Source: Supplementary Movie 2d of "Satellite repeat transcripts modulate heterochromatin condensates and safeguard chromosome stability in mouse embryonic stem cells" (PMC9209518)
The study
The authors film chromocenters, nuclear bodies where constitutive heterochromatin from different chromosomes clusters, in live mouse embryonic stem cells (E14Tg2a line), and test how RNA transcribed from major satellite repeats (MSR) affects them.

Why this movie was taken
It is part of the basic description of chromocenter behaviour, with no transcript depletion mentioned. One cell expresses doxycycline-induced TALE-MSR-mClover, a fluorescent protein that binds MSR DNA and so marks chromocenters. Single panel: the green objects are the segmented signal drawn as 3D surfaces, not the raw fluorescence. Only chromocenters are labelled; the nuclear edge is not shown. The view changes: the scale bar reads 3 µm in the first frame and 1 µm in the last, so objects look larger from zoom alone and some may leave the frame. Timing is unsure: the legend for Movies 2a-d says one image every 2 min for 60 frames (2 h), but the printed clock runs from 0.603 s to 39.000 s. Some frames are repeats.

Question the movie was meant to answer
Do individual chromocenters change in shape, number or relative position over time, and if so how?

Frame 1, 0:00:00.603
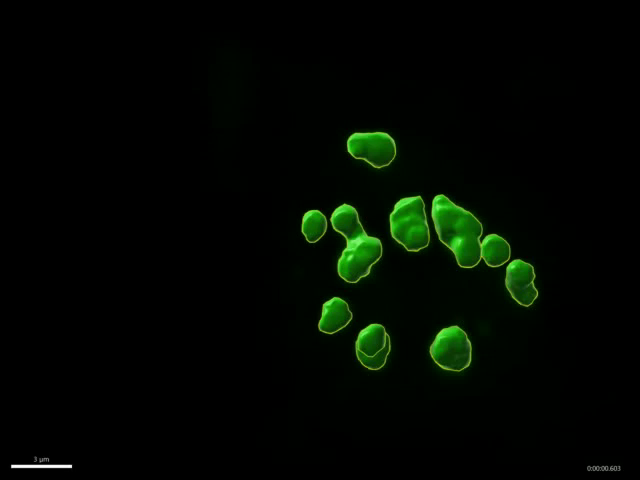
Each chromocenter here is a cluster of pericentromeric heterochromatin contributed by several chromosomes. Mouse chromosomes carry long arrays of major satellite repeats beside their centromeres. From other work, these arrays bear H3K9me3, bind HP1 proteins (PMC3022755), and gather into shared bodies inside the nucleus. They are also transcribed, and the study asks whether that RNA affects how chromocenters are organised and behave. This movie supplies the undisturbed baseline: TALE-MSR-mClover binds the repeat DNA itself, so the surfaces report where the satellite arrays lie.

The cell has about eleven separable chromocenters spread across roughly 11-12 µm, far fewer than its roughly 40 chromosomes, so most must hold repeats from several of them. They are not uniform spheres: some are compact and about 1-1.5 µm wide, while others are lobed and reach nearly 4 µm. One has two lobes joined by a narrow bridge, which could be a fusion, a separation or a stable tether; a single frame cannot say which. A small round chromocenter meets the largest elongated one in projection, and another pair overlaps; in both cases the bodies may lie at different depths. The region they surround, free of satellite DNA, may hold a nucleolus, but nothing here labels one.

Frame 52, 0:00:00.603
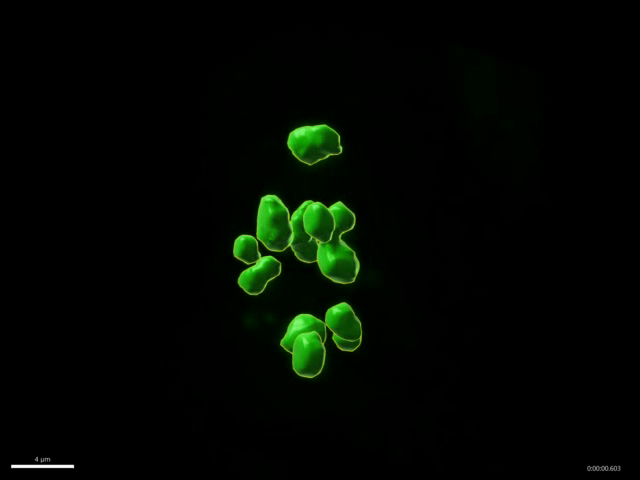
The chromocenters did not move: the clock is still at 0.603 s while the view turns around the nucleus, so this interval shows their three-dimensional arrangement at one moment, with no fusion, separation or displacement.

All eleven can still be accounted for. The overlapping pair resolves into two distinct bodies at different depths. The small round chromocenter proves to lie behind the largest elongated one with a gap between them, so their meeting in the first view was only projection. The bridge in the two-lobed chromocenter, by contrast, persists from several angles, so its lobes are probably continuous satellite chromatin, within the limits of resolution and the segmentation threshold.

Seen nearly edge-on, the set was less than half as wide as in the first view, which suggests that the chromocenters occupy a flattened volume, perhaps because the nucleus itself is flattened. Their closeness in this projection is therefore not evidence of clustering.

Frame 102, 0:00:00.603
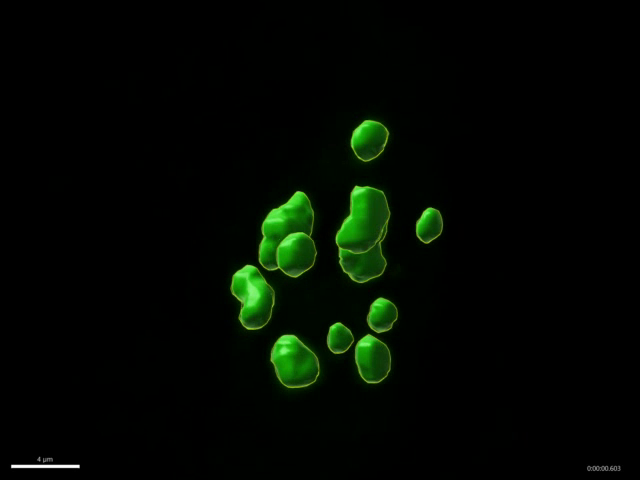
The nucleus is still seen at a single instant, with the clock at 0.603 s and the view turning, so the chromocenters did not move, fuse or separate. The same eleven remain.

The new angles strengthen the idea of a flattened distribution, since the set opened to about three times its narrowest edge-on width. They also show the chromocenters surrounding a region without segmented satellite DNA. In other mouse cells, chromocenters often border nucleoli, so a nucleolus is plausible there but unproven.

The two-lobed chromocenter kept its narrow neck until a larger one hid it, further supporting a continuous satellite domain. The round chromocenter now in front of a lobed one stood apart from it moments earlier, so that overlap is only depth. The topmost body seems to shrink because it is elongated and now seen nearly end-on.

By the scale bar the set would now span about 16 µm instead of 11-12 µm, yet nothing in the nucleus has changed. The bar therefore does not follow the nucleus as it swings nearer the viewer, and absolute sizes here are uncertain by about a third.

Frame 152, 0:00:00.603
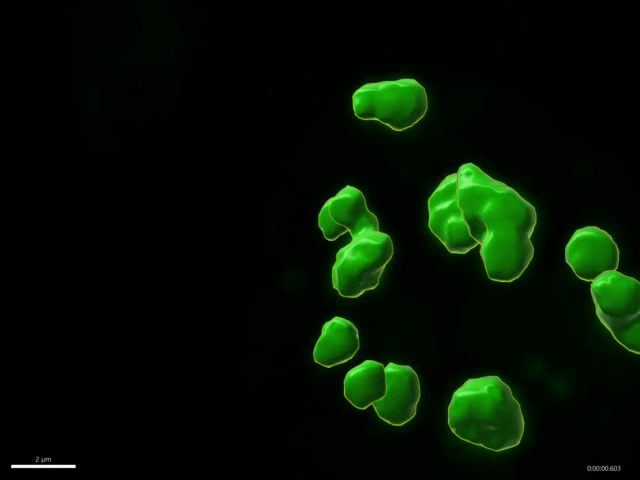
The chromocenters are still held at one instant (clock 0.603 s) while the view turns and moves closer, so their satellite chromatin has not moved, grown, fused or split. All eleven remain, although the zoom is starting to crop one.

The narrow-necked chromocenter has come back into view with its bridge intact, strengthening the case for a continuous domain. A second, bean-shaped chromocenter keeps a broader waist as it turns, so elongated, lobed forms recur in this nucleus. They probably reflect satellite arrays from several chromosomes that have not rounded into a sphere, but recent fusion or early separation would look the same here.

The large lobed pair and the two smaller bodies now overlapping below were separated by gaps from other angles, so their apparent contact is projection. The topmost body has lengthened again, confirming it had been seen nearly end-on.

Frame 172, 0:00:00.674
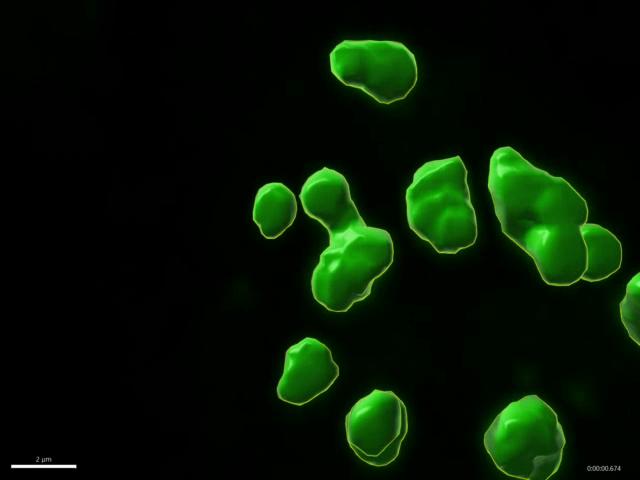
The chromocenters show no detectable remodelling: the clock stays at 0.603 s for nearly the whole interval while the view turns, and its first advance, to 0.674 s, brings no fusion, split or change of shape beyond the turning and zoom. That says little about stability, because the real time in this step is uncertain and may be too short for a body of condensed satellite chromatin to move noticeably.

The two large lobed chromocenters now have a clear gap between them, as does the small one that overlapped the narrow-necked body, so these are separate domains. The round chromocenter passing behind the large bean-shaped one stood clear of it moments ago, so this new overlap is depth, not contact.

The neck, now almost unobstructed, still joins its two lobes, and the bean-shaped body keeps its waist. These are the places to watch for fusion or separation once time runs. All eleven persist, one mostly cropped.

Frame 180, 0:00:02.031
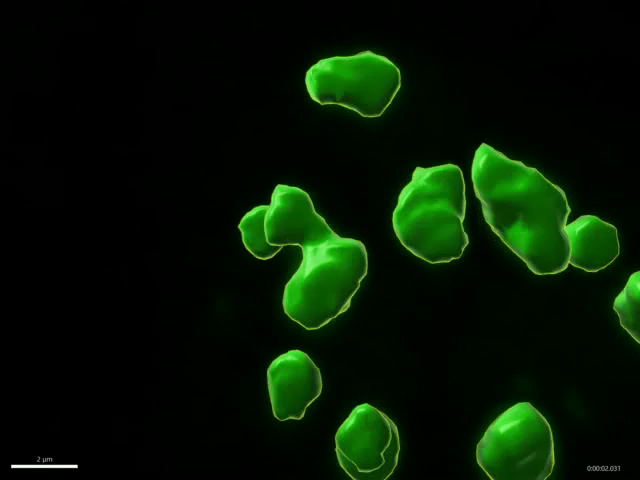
The chromocenters now begin to move and change outline, yet none has fused or split. The change comes in two steps, near 1 and 2 s on the clock, with held outlines between them. That fits one real image per clock second, so if the 2-min legend holds, this is about four minutes.

In the second step, with the view nearly steady, the large bean-shaped chromocenter and its round neighbour shift about 0.4 µm one way, while the topmost body shifts about 0.3 µm roughly at right angles to that. (The printed bar value is rounded: the bar shrank by a quarter without relabelling, so distances are about three-quarters of face value.) The set therefore does not simply drift together, though nuclear rotation could contribute, and without a labelled edge it cannot be subtracted.

The narrow-necked chromocenter bends and its bridge broadens without breaking, which suggests a deformable connection. The bean's waist flattens almost away, weakening it as a possible fission site, and its neighbour protrudes a small bump. Thermal and active chromatin fluctuations probably contribute, but segmentation noise could produce the finest bumps. The small body now overlapping the neck's upper lobe may lie behind it, so contact is unproven.

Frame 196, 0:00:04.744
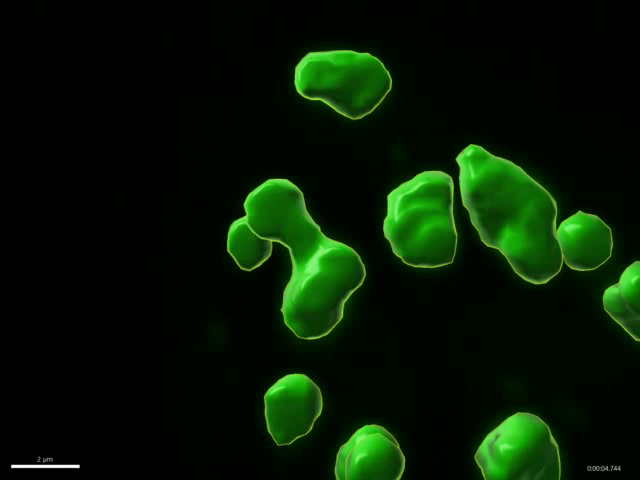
The chromocenters keep deforming and shifting without any fusion or split, in two steps with still periods around them. The steps again fall one per clock second, which supports reading each clock second as one acquired image.

The narrow-necked chromocenter's lobes move apart by about a fifth, from roughly 1.5 to 1.75 µm centre to centre, and its neck lengthens without breaking. Its lower lobe rounds at the corners and gains a side indentation. Probably the linked satellite chromatin yields as its lobes are pulled by their own chromosomes, though a change in orientation could also lengthen it in projection. The small body beside the upper lobe slides along it and keeps its own outline, which suggests they have not merged.

The middle chromocenter loses its bump and notch, so those were transient, while the bean regains a shallow waist. The small body below the necked one moves about 0.25 µm farther from it, more than the slight zoom explains. The overlapping pair beneath also rearranges, so nuclear rotation may contribute.

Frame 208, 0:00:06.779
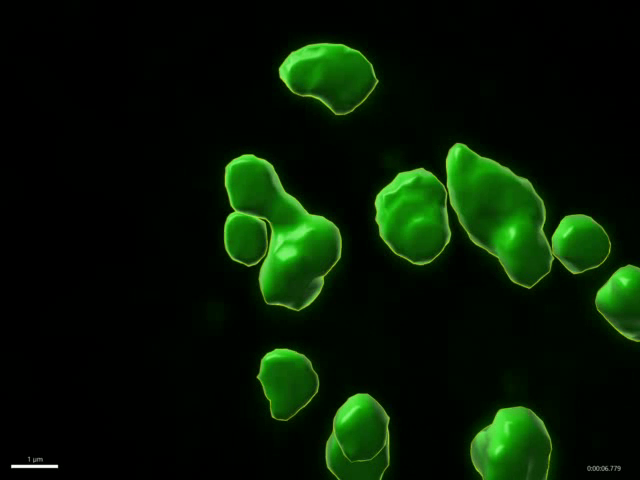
The chromocenters reposition regionally, with neighbours moving together, and again no fusion or split. In two steps, the narrow-necked chromocenter, the small body below it and the overlapping pair all shift about half a micrometre the same way. Most others move less, and the gap beneath the necked body barely changes. Coherent chromatin motion could explain this. Simple in-plane nuclear rotation fits poorly because the topmost body's shift does not match, but tilt remains possible.

The lobes of the necked chromocenter stop moving apart, while its bridge becomes shorter and broader. That argues against steady progress towards separation and for a pliable satellite connection. The adjacent small body slides into the recess beside the neck and keeps its own outline. The middle chromocenter rounds up and its gap to the bean nearly closes, without merging; the bean's waist deepens.

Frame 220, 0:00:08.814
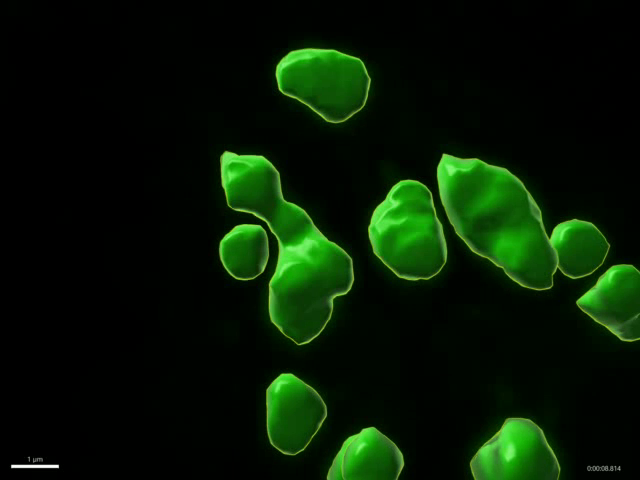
The necked chromocenter stretches again without breaking. Its lobe centres end about 40% farther apart, far more than the slight zoom explains. First the lower lobe moves away from the topmost body, together with the small body below it and the overlapping pair. Then the upper lobe draws back the other way while the bridge lengthens. After the shortening noted before, this suggests a satellite-chromatin tether that repeatedly extends and recoils, probably as the chromosomes anchored in each lobe move separately. A change in tilt could contribute.

The small body beside the neck leaves its recess with a clear gap, so their close approach did not lead to fusion. The middle chromocenter comes close to the bean, then separates and narrows at one end. The bean's waist flattens away again, which argues against progressive fission there. The lower lobe's indentation also vanishes and returns, although segmentation could exaggerate it.

The regional shift reverses: the bodies that had just moved about half a micrometre toward the topmost body now move back by about as much, while the topmost body and bean move much less. The movement is therefore uneven across the nucleus and looks more like back-and-forth jostling, or a rocking nucleus, than directed travel.

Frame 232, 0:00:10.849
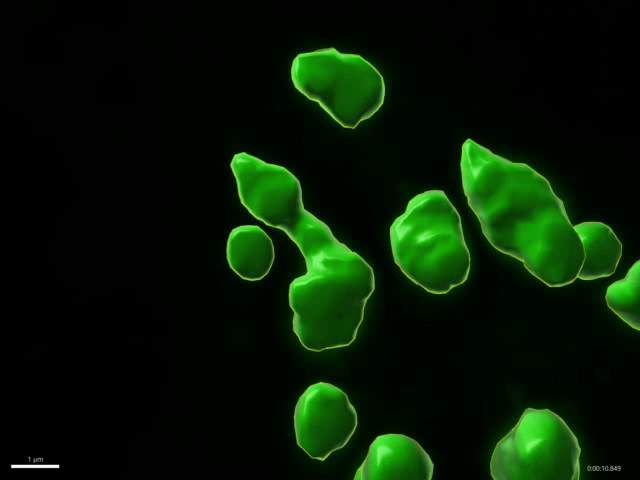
The chromocenters now mostly shift together, by roughly 0.3-0.6 µm in the same direction, again without fusion or split. The topmost body, which moved little before, joins in, so movement of the whole nucleus or cell probably contributes more here, although a view shift could look similar. The small body beside the neck lags and the one below the necked chromocenter moves farther, so some local chromatin motion probably remains.

In the first of two steps, the necked chromocenter's bridge shortens slightly and broadens, while the small body meets its upper lobe in projection. In the second, the bridge lengthens and thins, the upper lobe tapers, and the small body stands clear with its own outline. This second close approach without coalescence shows that proximity alone need not merge chromocenters, though they may have been at different depths. The bridge's reversal again fits a pliable satellite tether.

The middle chromocenter grows a narrow protrusion, then rounds up, while its gap to the bean widens.

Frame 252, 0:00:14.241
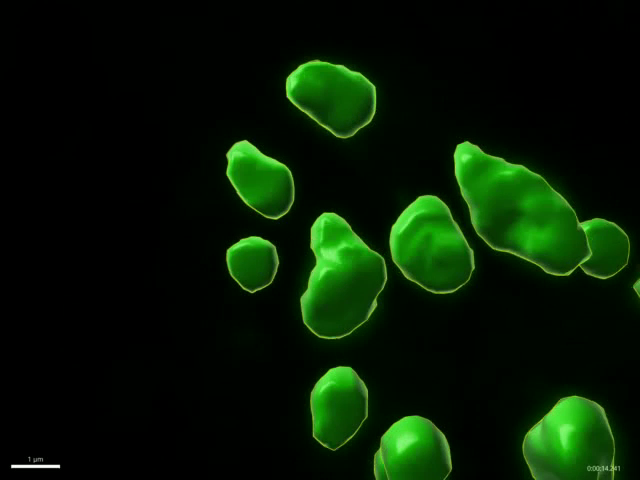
The narrow-necked chromocenter divides in two, the first fission in this movie. Its bridge, already long and thin, parts near the upper lobe in the first step, at about 11 s. The lobe centres move apart by only about a tenth in that step, so a small last pull on an already thin tether was probably enough. In the matching unsegmented movie of this cell (2c), the bridge's signal had faded from about three-quarters of the upper lobe's at the start to about a third before the break; it then falls to the level seen between unconnected bodies, so the fission is not a segmentation artefact. A thread too faint to detect cannot be excluded.

Most of the bridge stays with the lower lobe as a stub, which then becomes blunter, probably as satellite chromatin retracts into the larger body. The pieces remain separate through three further changes of shape, while their gap opens from about 0.3 to 0.5-0.6 µm.

My earlier view that the bridge's reversals argued against progress to separation was too strong: a tether can recoil repeatedly and still part. The middle chromocenter meets the lower piece in projection, then draws clear without merging. The bean stays whole and blunts at its tip.

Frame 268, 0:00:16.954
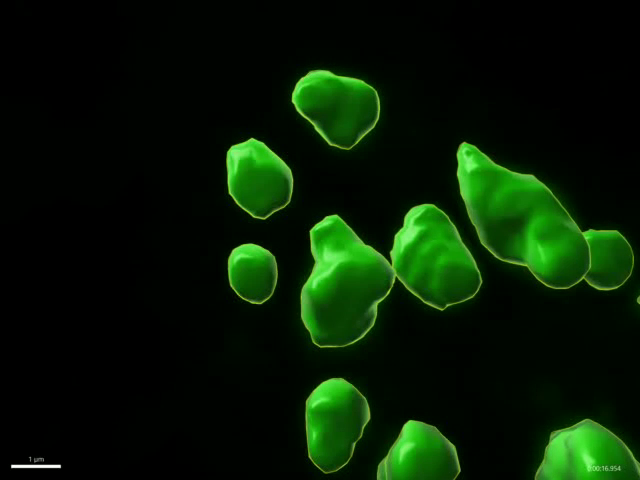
The fission holds: the two daughter chromocenters stay apart through two further changes of shape, with their gap slightly wider. The upper piece rounds from a tapered form, as cohesive satellite chromatin might once a pull is released. The lower piece keeps its stub as a distinct knob, so the retraction I described is incomplete, and satellite chromatin may still be held there by its own chromosomes.

In the first step, the middle chromocenter and the small body below the lower piece each extend a fine process. Both are gone by the second, so they are either brief excursions of satellite chromatin or segmentation artefacts. In that second step, the lower piece bulges until its outline meets the middle chromocenter's, but each keeps its own boundary, so fusion is not shown.

The bean changes most, with its far end swelling into a rounded lobe behind a renewed waist. It remains one body, and earlier waists there have vanished, so this could be reversible deformation or the start of another separation.

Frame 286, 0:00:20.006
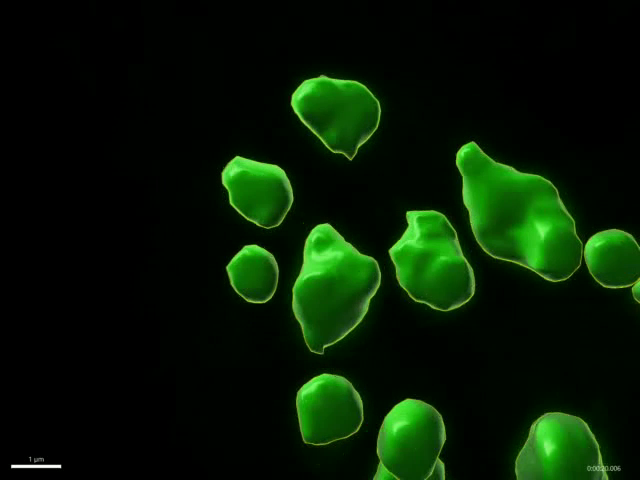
The fission still holds, through four further changes of outline, and no chromocenter fuses, although the daughters come back toward each other: their gap halves from about 0.67 to 0.33 µm over three changes, then reopens to about 0.55 µm. The pieces therefore fluctuate around a separation.

The lower piece's stub shortens and broadens into its body, its side notch fading by the third change. This supports the slow retraction I first proposed, with cohesive satellite chromatin probably drawing the old tether in, although a small knob remains at the tip.

The middle chromocenter separates from the lower piece, so their meeting outlines did not lead to merging. It then extends a knob that lasts through two outlines before broadening into a blunt corner. That persistence makes it more likely to be a real excursion of satellite chromatin than segmentation noise.

The bean's waist becomes shallow again and it stays whole, which weakens the idea of a second fission. Its round neighbour emerges with a narrow gap, as expected for a separate body.

The overlapping pair moves back and forth by roughly half a micrometre relative to the topmost body, nearly meeting the small body beneath the lower piece before parting. This looks more like constrained jostling than directed travel, though nuclear tilt may contribute.

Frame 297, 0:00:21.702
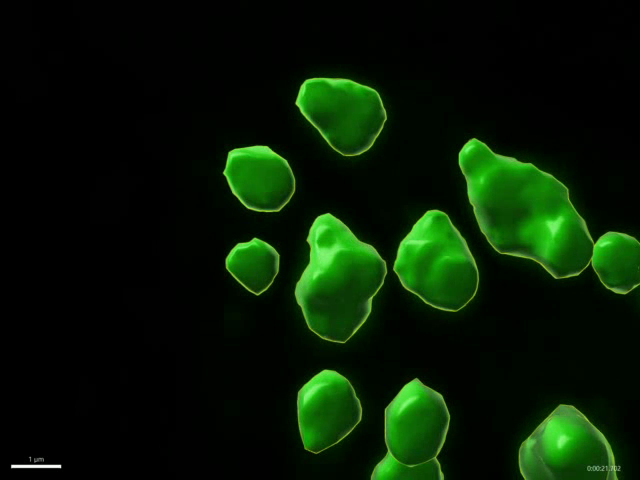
The fission holds through a single change of outline, and nothing fuses. The upper daughter rounds from an angular form to a smooth oval, keeping a similar gap from the lower piece as both shift about 0.2 µm the same way. That shared shift suggests regional or nuclear movement, or perhaps a lingering unseen tether, rather than the daughters being actively pulled apart.

The lower piece loses the fine hook at its far end and rounds there, while its side notch returns and sets off the old stub again. My reading of the stub as steadily retracting was therefore too confident: this satellite chromatin still fluctuates, and chromosomes within the stub may hold it out.

The middle chromocenter's corner smooths into a broad taper, so its excursion was reversible. The bean's end now meets its round neighbour in projection, but each keeps its own boundary. The nearer member of the overlapping pair shifts about 0.35 µm while the small body beneath the lower piece barely moves, so motion remains uneven, although tilt could contribute.

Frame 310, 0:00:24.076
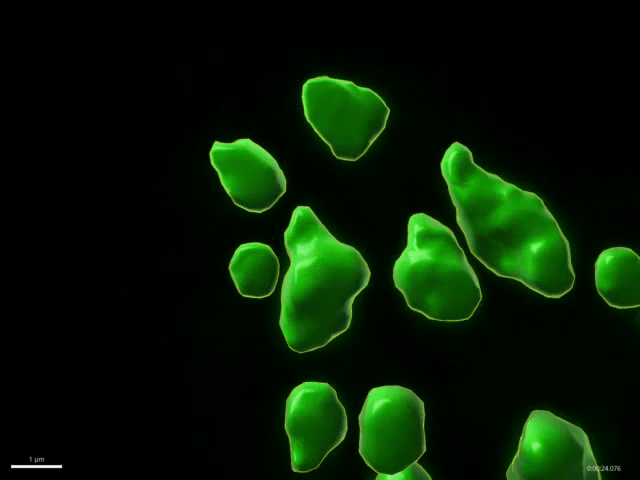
The fission still holds through three changes of outline, and nothing fuses, but the daughters are not drifting steadily apart: their gap stays near 0.6-0.7 µm for two changes and then drops to about 0.35 µm. The lower piece lengthens by about 13%. Its stub first becomes angular, then knob-like, and finally extends into a clear taper toward the upper daughter, which draws out a point on its opposite side. Satellite chromatin in the stub is therefore not simply being retracted. It is probably still pulled by its own chromosomes; a thread too faint to detect is possible but not seen.

The small body beside the old neck comes to within about 0.1 µm of the lower piece, yet keeps its own boundary.

The bean narrows and draws clear of its round neighbour, so that meeting was not fusion. A knob reappears on the middle chromocenter where its corner had smoothed, suggesting a recurrent, chromosome-anchored excursion. The small body beneath the lower piece briefly grows a side bump, possibly a segmentation artefact. Much of the set shifts one way, then partly back, which fits nuclear wobble plus local jostling.

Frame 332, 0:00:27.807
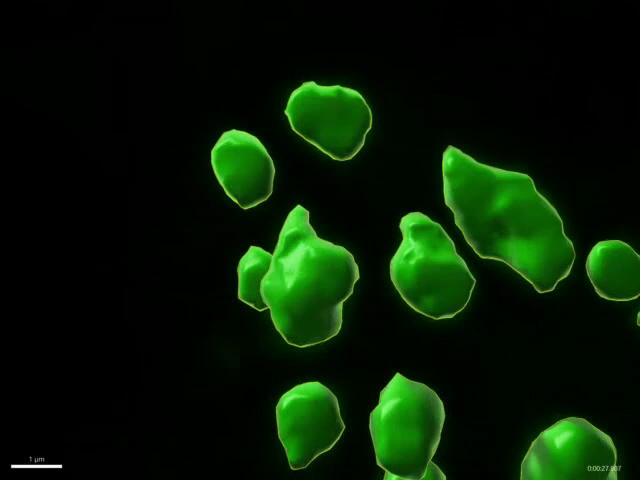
The fission holds through three changes of outline, and nothing shows a fusion. The daughters' gap widens from about 0.35 to 0.5 µm in the first change and then stays near 0.5-0.55 µm, so they still fluctuate around a separation. The upper daughter loses its outer point, briefly extends one on its lower side, then rounds to an oval. The lower piece broadens while its stub sharpens, and a hook that appears at its opposite end is gone by the second change. Satellite chromatin is probably both cohesive and tugged by its own chromosomes.

The small body beside the old neck slides until the lower piece partly hides it. A sharp boundary remains between them, which favours a difference in depth, though contact is possible.

The overlapping pair's nearer member and the large cropped chromocenter move away together by roughly 0.5 µm relative to the rest, then return, probably reflecting nuclear tilt or regional motion. The middle chromocenter blunts, regains its knob and draws away from the intact bean, further evidence for a recurrent excursion.

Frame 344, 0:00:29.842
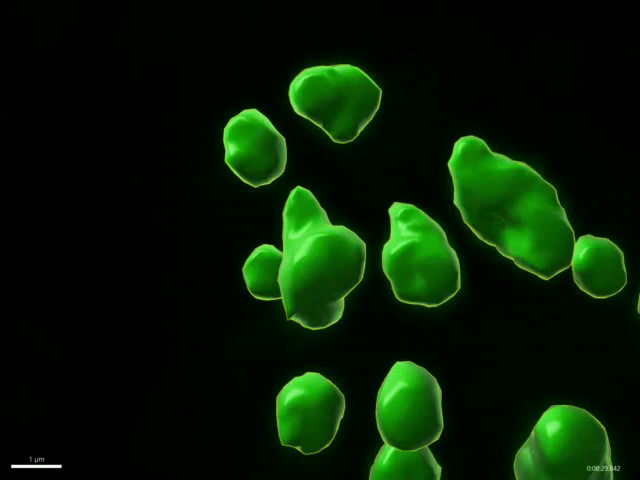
The fission still holds through two changes of outline, and nothing visibly fuses, but the daughters come closer again: their gap shrinks from about 0.5 to 0.35 µm, close to the smallest values since they parted. The lower piece's stub broadens from a sharp point into a blunt cone, and its far end becomes set off as a rounded lobe by a deeper notch. That lobe may reflect satellite arrays held by different chromosomes, though turning could expose it, and the tiny spike beside it is probably a segmentation artefact.

The bean's round neighbour closes a gap of about 0.2 µm until their outlines meet. Each keeps its boundary, and a similar meeting reversed earlier, so this is proximity rather than coalescence. The middle chromocenter keeps its tapered knob and draws farther from the bean.

The overlapping pair's nearer member, the small body beside it and the large cropped chromocenter shift one way, then about twice as far back, while the upper daughter moves the same way both times. Nuclear wobble probably combines with local chromatin motion.

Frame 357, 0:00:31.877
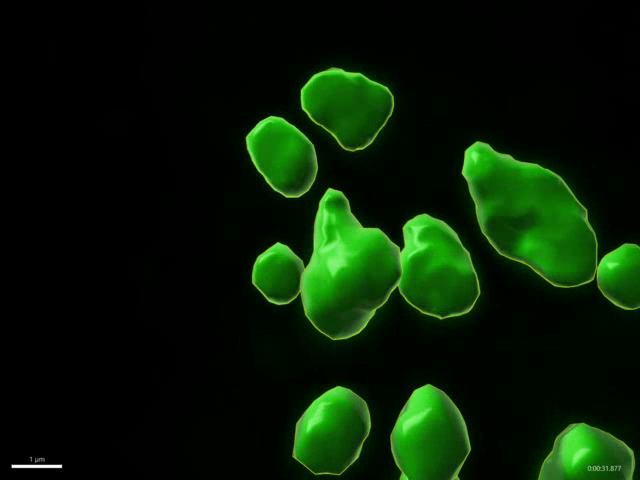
The fission still holds through two changes of outline, and no chromocenter fuses, but the daughters are now the closest they have been, about 0.3 µm apart. Both move roughly 0.3 µm farther than the topmost body in much the same direction. This favours shared regional chromatin motion or an unseen tether, though tilt remains possible.

The lower piece's stub turns squarish, then narrows into a longer, knob-tipped process, so its satellite chromatin is still being drawn out, probably by chromosomes anchored there. The far-end lobe smooths into the body and the spike vanishes, weakening my suggestion of a separately held domain.

The small body beside the old neck slides out from behind the lower piece as a distinct body, so their overlap was mainly depth. On the other side, the middle chromocenter's gap of about 0.35 µm closes stepwise until their outlines meet. Their boundary stays sharp, and earlier meetings reversed. The middle body's knob broadens into a blunt end, another reversible excursion.

